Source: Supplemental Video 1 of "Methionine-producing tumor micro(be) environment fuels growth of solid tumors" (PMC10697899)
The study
The authors ask how the supply of the essential amino acid methionine, including methionine made by bacteria, affects human lung adenocarcinoma (LUAD) cells. They use the cultured lines A549, H2009 and H2030, and vary the methionine in the medium.

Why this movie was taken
It is the live-microscope version of a wound healing assay, in which a cell-free gap is made in a layer of cells and then filmed. Two greyscale panels without fluorescent markers are shown side by side: left, labelled 0uM, medium with no added methionine; right, labelled 50uM, medium with 50 µM methionine, about the level in the standard growth medium RPMI-1640. The labels are taken to be methionine concentrations. The black bars beside the panels are not data. Which of the lines is filmed, the frame interval, the total duration and the scale are not given.

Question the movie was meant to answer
How do the cells around the gap behave over time at each methionine level, in movement, in division and in filling the gap?

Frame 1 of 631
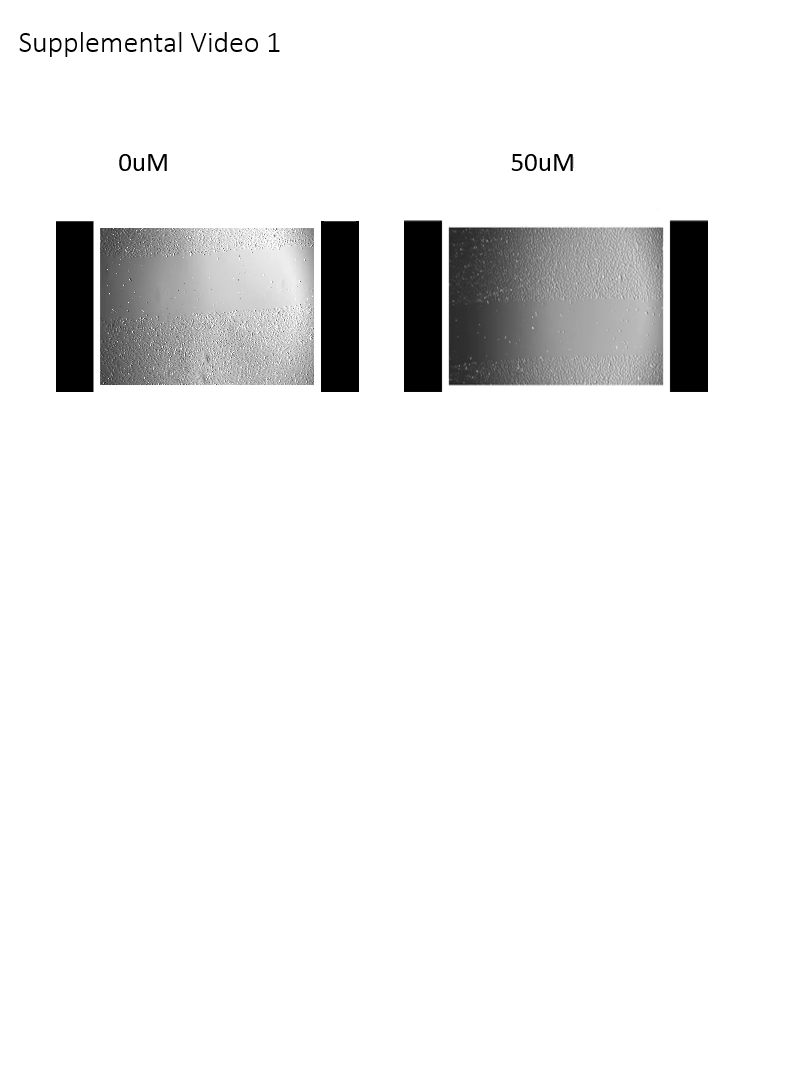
Two sheets of lung adenocarcinoma cells, without and with methionine, each face a freshly made cell-free strip. Gap-edge cells lose contact on one side; in other epithelial cultures this frees them to polarise, push out actin-driven lamellipodia, grip the substrate through integrins and pull followers along through cell-cell junctions. Division behind the edge adds cells and eases crowding, so closure mixes migration with growth.

Methionine could feed both. It starts new proteins and, as S-adenosylmethionine, supplies methyl groups and supports polyamine synthesis. Many tumour lines stall in the cell cycle without it, whereas crawling can probably continue for a while on existing actin, adhesions and ATP. The comparison therefore asks whether starvation limits movement, division or both.

At this point neither sheet has visibly invaded: both margins are nearly straight, and the strips are similar in width, holding only scattered specks, probably loose cells or debris left from making the gap. The sheets are dense on both sides. The cells without methionine look more granular, with more rounded, refractile bodies, while those at 50 µM form a smoother cobblestone over much of the field. The loose specks at 50 µM look softer too, so that picture is probably less sharp, and the contrast cannot be taken as early stress or detachment in the starved cells. Uneven lighting and different seeding could add to it, and prior time in each medium is unknown.

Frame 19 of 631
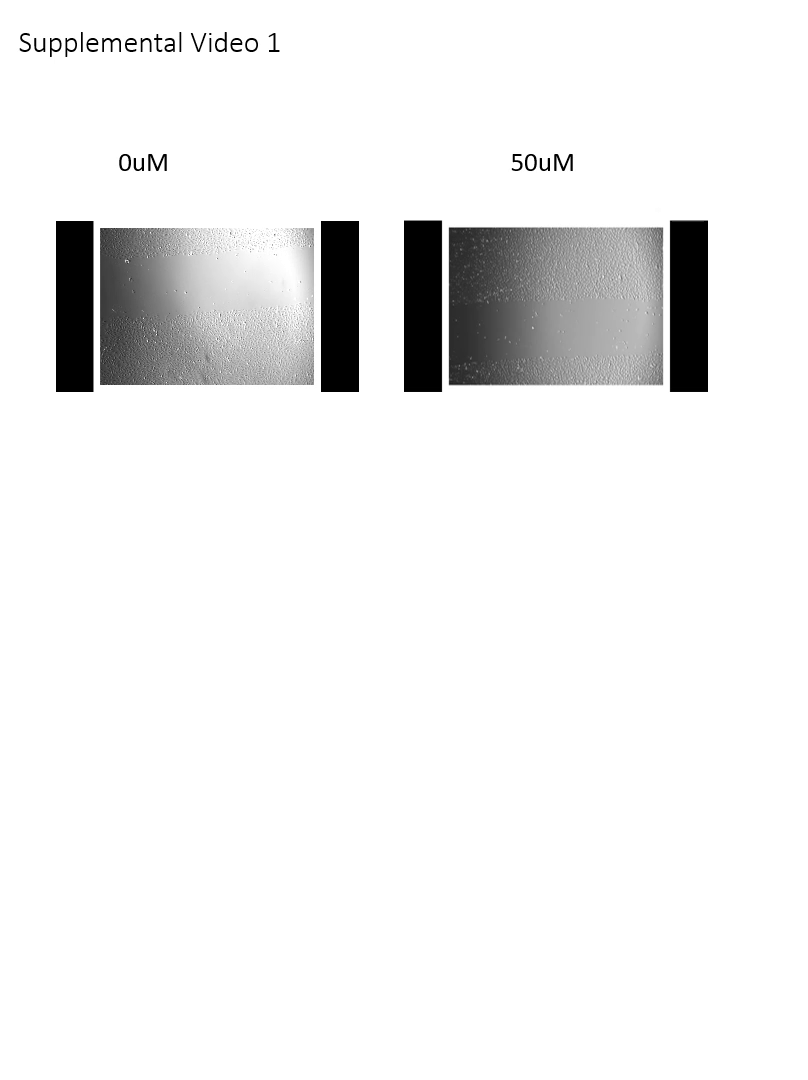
The cells without methionine seem to be settling and spreading rather than closing the gap. Their sheet loses much of its granular, refractile look and becomes a smoother cobblestone, as expected when rounded cells flatten and re-grip the substrate after handling. Spreading of this kind probably runs on actin and integrins the cells already have, so it says little yet about methionine supply. Illumination also shifts strongly here, so some of the smoothing may be optical. The earlier hint of stress or detachment in this sheet is therefore weaker.

Loose bodies in this gap thin out and change places, and a small refractile clump appears by one margin and stays, which fits drifting detached cells or debris more than crawling. The margins advance little, if at all.

At 50 µM even the loose specks hold their places, so that panel may not be advancing in time yet; its stillness should not be read as slower migration.

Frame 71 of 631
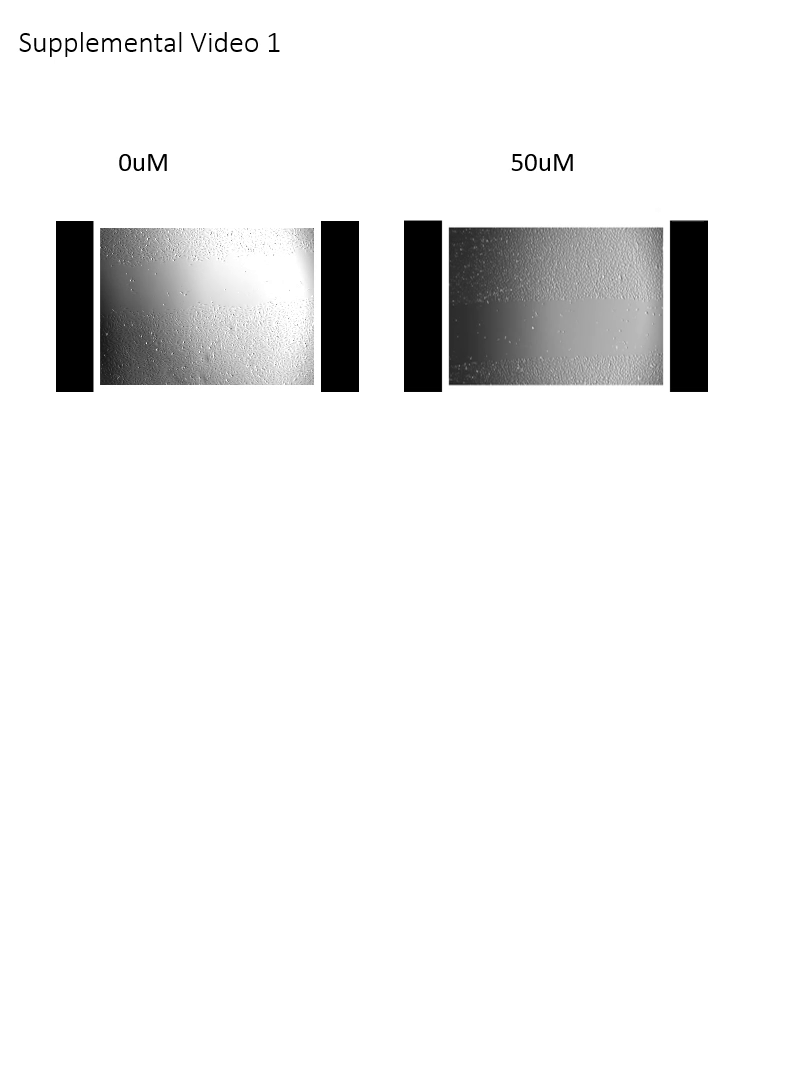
The cells without methionine have begun to close the gap. Both margins creep inward and the strip loses roughly a fifth of its width, gradually rather than in a burst. The fronts stay broad and joined to the sheets behind, with few separate cells ahead of them, so this looks like collective advance. Edge cells are probably extending lamellipodia and drawing followers along, though protrusions cannot be resolved here. Starvation has therefore not stopped movement, which fits crawling on existing proteins, perhaps helped by internal methionine recycling.

Not everything left in the gap is debris. Three isolated bodies keep their footing while loose ones drift past, and one of them lengthens and creeps across to its neighbour, so these are probably attached cells crawling on their own. Another looks double from about frame 41; that could be a division, but two touching cells coming apart or into focus would look alike. The refractile clump by the margin breaks up and is gone by about frame 41, as loose material would.

Bright, rounded cells are scattered through the larger sheet, now more conspicuous. They could be rounding for mitosis or loosening and dying; without seeing daughters or detachment, they are not evidence of division.

At 50 µM the margins and even individual specks remain fixed, so playback still seems not to have started there and the two rates cannot be compared.

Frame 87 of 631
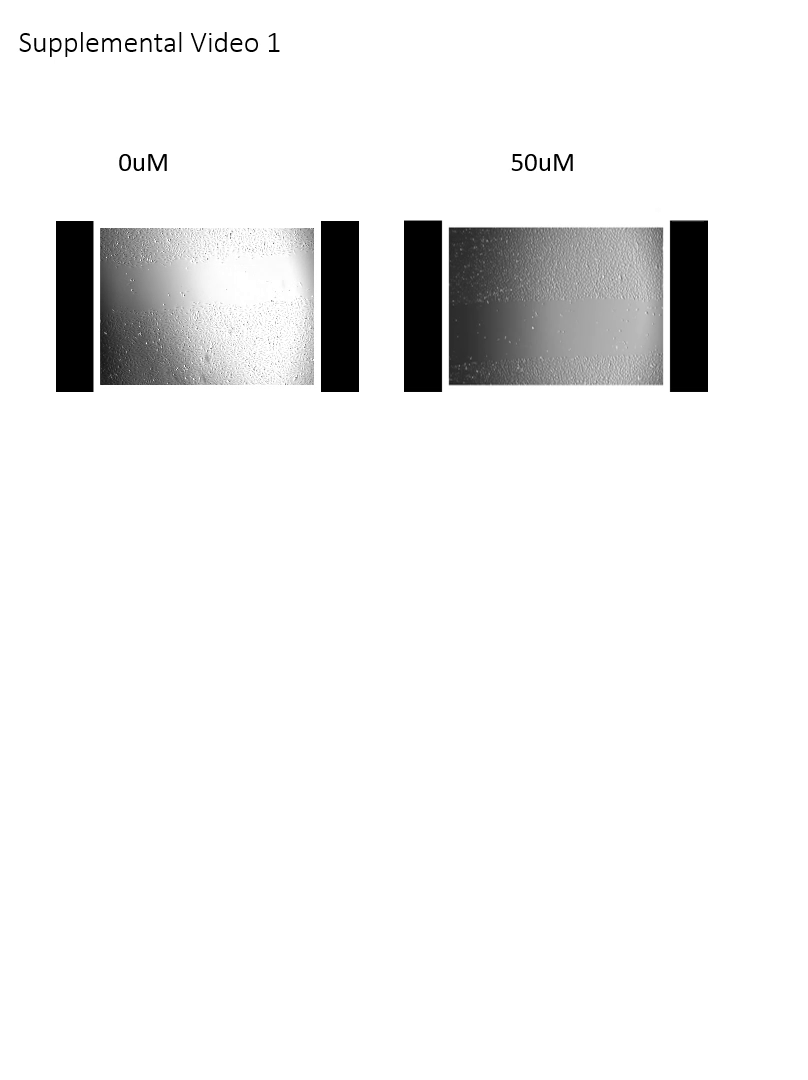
The cells without methionine keep creeping into the gap at about the pace they already had. The strip loses only about another twentieth of its starting width, because the interval is short, but both margins contribute and neither retracts. They stay broad and continuous, with no obvious stream of single cells entering the strip, so the edge cells still seem anchored to the substrate and joined to the cells behind. Lack of methionine has not begun to stall them yet.

The isolated bodies in the gap still hold on, and two that had drawn together stay in contact, as attached cells would.

The rounded cells stand out more sharply across the larger sheet, but the brightening illumination and flickering contrast could produce this without any more cells rounding. No rounded cell can be followed into two daughters or seen to detach, so division and death both remain unresolved.

The 50 µM sheet is still unchanged down to its specks, so it still offers no comparison of rates.

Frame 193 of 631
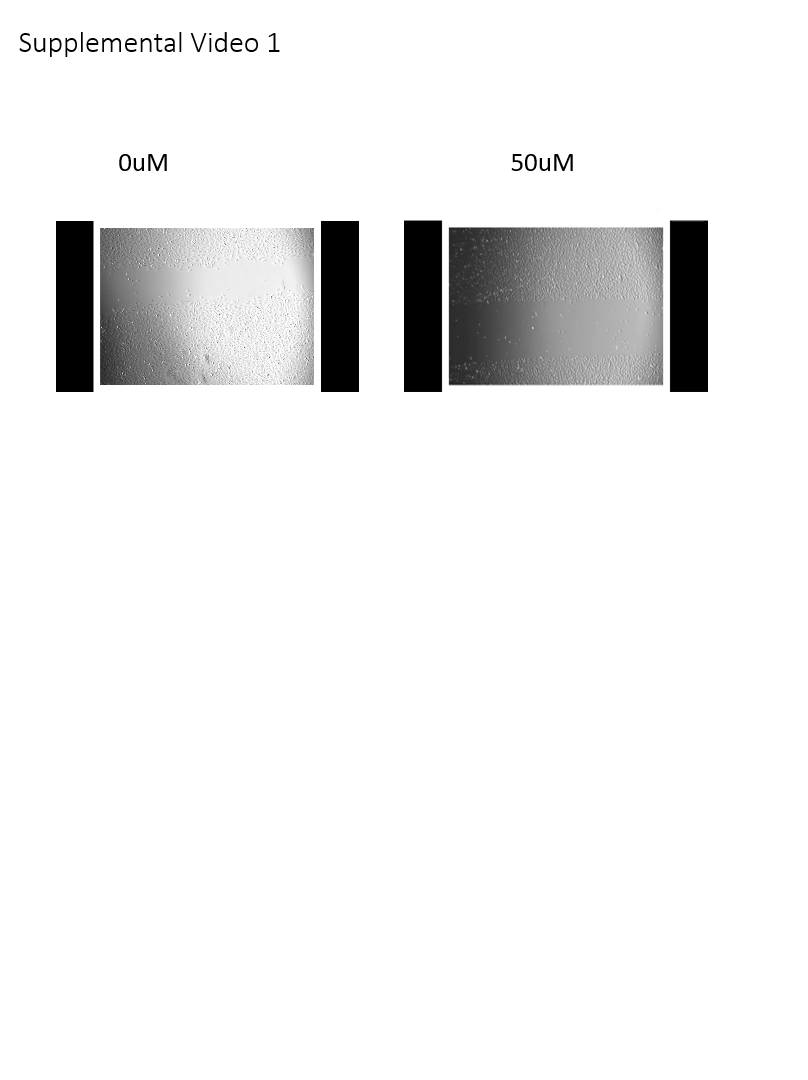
The cells without methionine keep closing the gap, but their advance fades during this interval. The strip loses roughly another fifth of its width, bringing the total to about two-fifths, and most of that comes before about frame 130; afterwards the margins move at about a third of their early pace or less. This could mark shrinking methionine pools, an early spreading phase ending, or too few new cells arriving from behind. The fronts stay attached to their sheets but look more uneven, with small groups of cells projecting ahead. In other epithelia follower cells pull on their neighbours at the margin and so select such leaders [PMC6110746], which may be happening here.

The sheets behind show no obvious tears as they extend, and many cells now stand out singly as short, drawn-out shapes, as cells spreading and crawling would. Spreading, following and division could all help cover the added area, and these frames cannot separate the three. Many cells look rounded or in sharper relief, but without visible daughters or detachment this does not show mitosis or starvation-induced death.

The 50 µM panel remains fixed, so the effect of methionine on closure still cannot be judged.

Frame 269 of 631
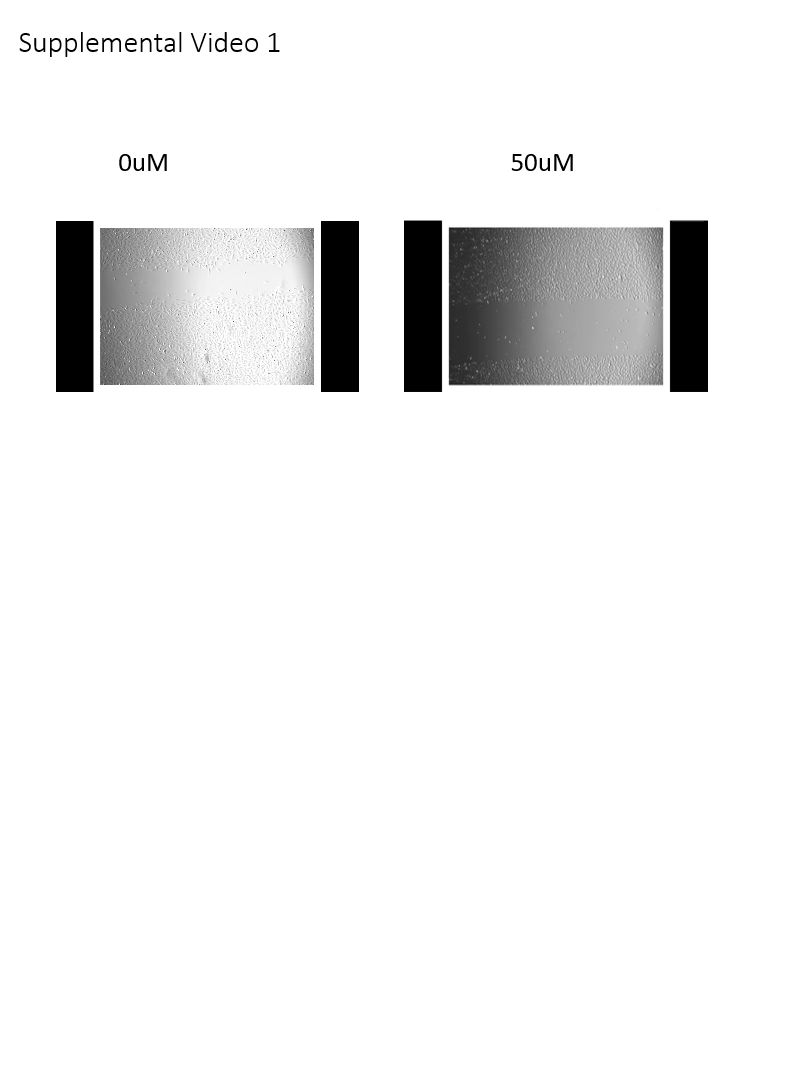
The cells without methionine keep their sheets intact but have clearly slowed. The strip loses only about a twentieth of its starting width, at about a quarter of the early pace, with no burst, retraction or breakaway stream of single cells. Shrinking methionine pools could be limiting the renewal of adhesion and cytoskeletal proteins, or few new cells may be arriving from behind. Adhesion signalling could also be failing: in breast cancer lines, methionine deprivation slows wound closure, and in one of them it lowers focal adhesion kinase phosphorylation within hours [PMC5341870]. An early spreading phase that simply relaxed would look the same, and without the 50 µM comparison the slowing cannot be pinned on methionine.

The sheets stay continuous right up to their margins, with no holes opening, which argues against widespread detachment so far. Rounded bodies still dot both sheets, and many appear and fade within a few frames. Brief mitotic rounding would do this, but so would loose cells or shifting illumination, and none can be followed into daughters.

The 50 µM panel is still fixed.

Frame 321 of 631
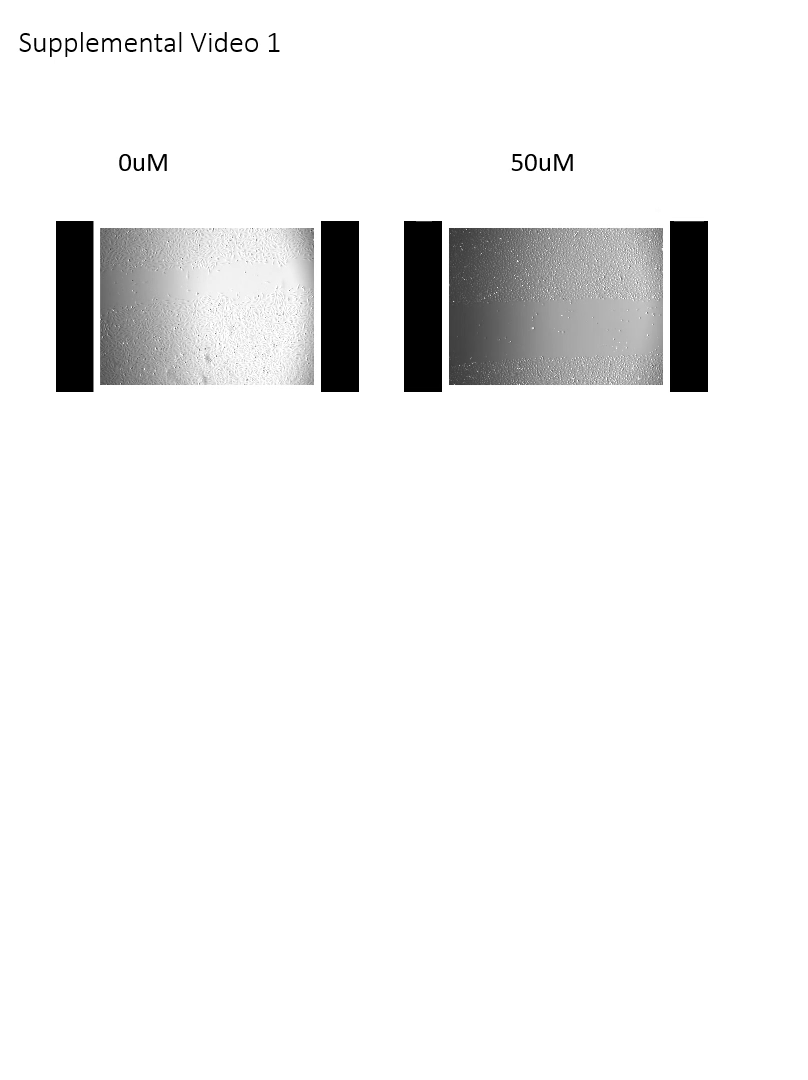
The methionine-fed cells are now showing change for the first time, so their filmed response seems to be starting only here. At about frame 317 their smooth cobblestone turns granular all at once, with many small refractile bodies across both sheets, and part of that relief fades again by the end of the interval. Cells rounding up or loosening after handling could contribute, but the loose specks in the gap sharpen and fade with the cells, so most of this is optical. A few specks also shift. Both margins stay straight and the strip keeps its width, so the sheets have not yet advanced. Since cells with methionine can look granular too, that texture in the starved sheet is even weaker evidence of starvation stress.

The starved cells have almost stopped advancing: their margins gain hardly any ground, and from about frame 313 the panel no longer changes at all. By then they have closed a little under half of the gap, with fronts still attached to intact sheets and a clear open strip between them. The slowing thus came before playback ended, so it is real rather than an effect of the frozen panel. A fair comparison must start from each panel's own first movement; neither division nor death can be resolved.

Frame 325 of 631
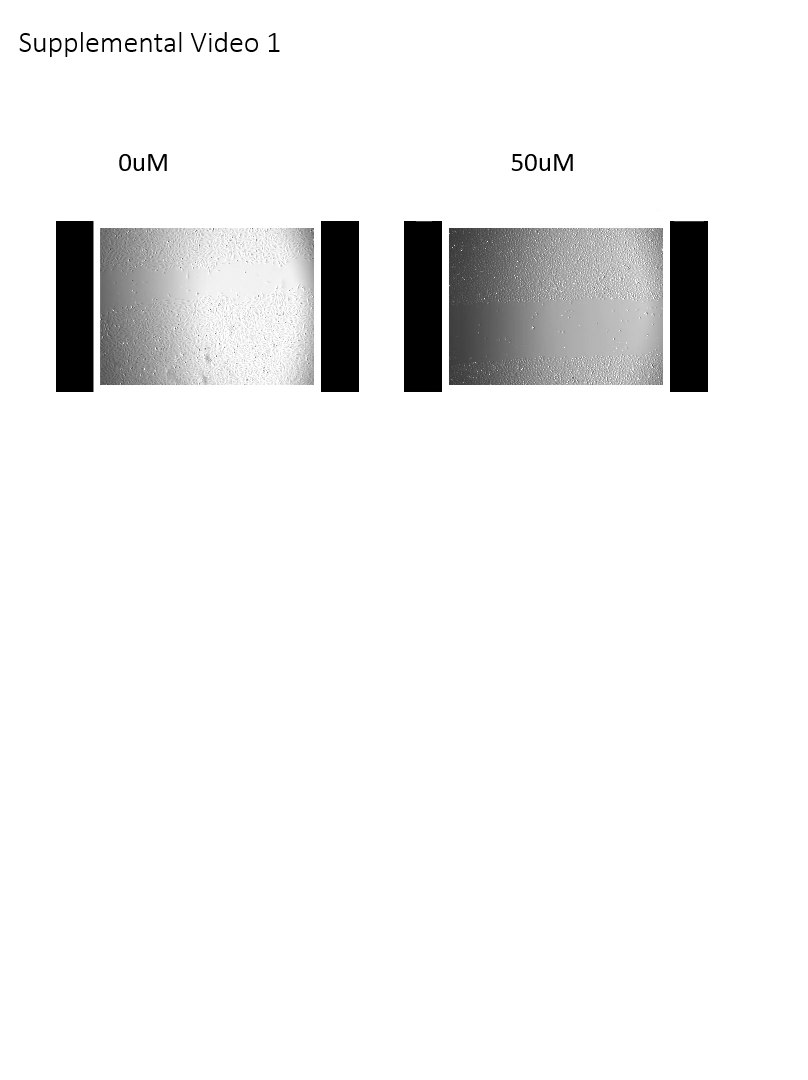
The methionine-fed cells do not visibly change over these few frames. Both margins stay straight, the gap keeps its width, and the sheets hold a finely granular cobblestone. Their relief and that of the loose specks in the gap dip slightly and recover together, and debris cannot spread, so refocusing or drifting light explains this better than cells flattening. The starved sheet also lost granular relief as its own sequence began, which suggests a shared start-up effect rather than a response to methionine level. Edge cells have probably not yet had time to polarise and pull followers forward.

The starved sheets show no change, with individual bodies holding their places as well as the margins. Playback there stopped just before the 50 µM sequence began, so the stillness should not be read as a new stall in migration.

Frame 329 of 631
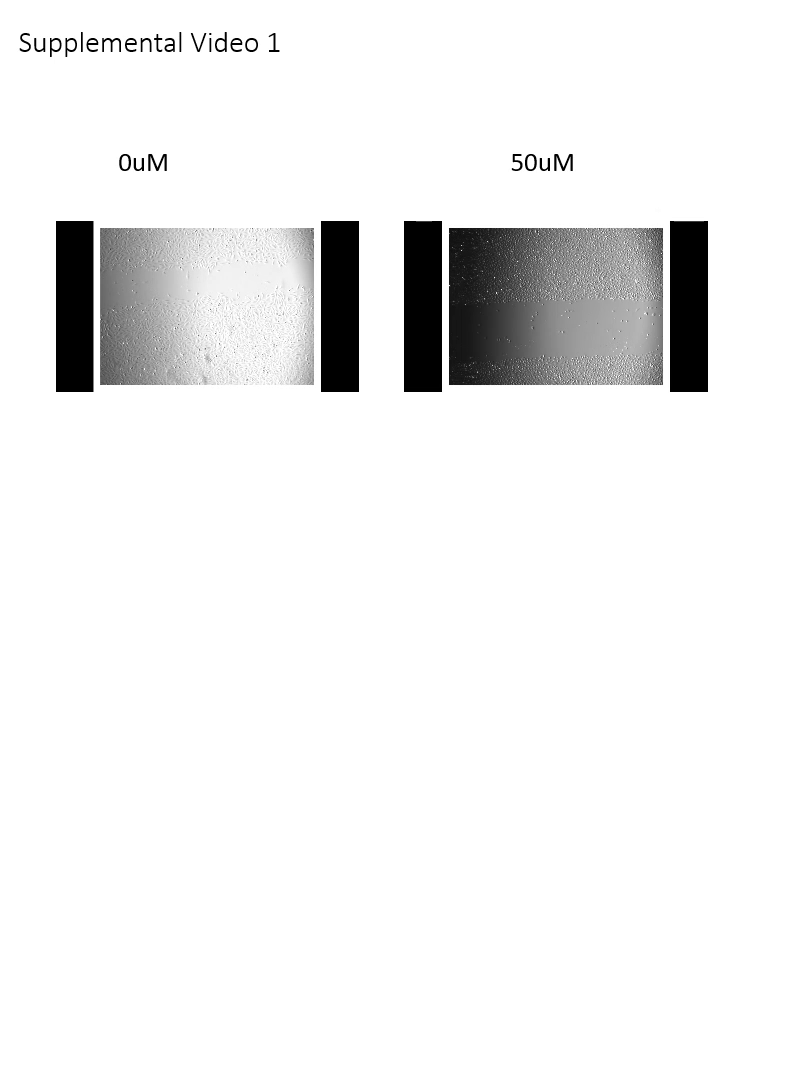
The methionine-fed cells have not yet begun to advance. Both margins stay straight, the gap keeps its width, and no cells project into it, so the sheets are still in the lag before visible closure. Edge cells may already be reorganising actin and adhesions toward the free side, but nothing at this scale shows it.

The cells at one end of these sheets seem more sharply rounded, yet the empty substrate beside them darkens at the same moment. Uneven illumination therefore explains the change better than mitotic rounding or loss of grip. A few loose bodies in the gap brighten, fade or shift from one moment to the next while the margins hold, as expected of unattached cells or debris rather than crawling cells.

The starved sheets remain fixed down to individual bodies, which supports playback having ended there and says nothing further about their migration.

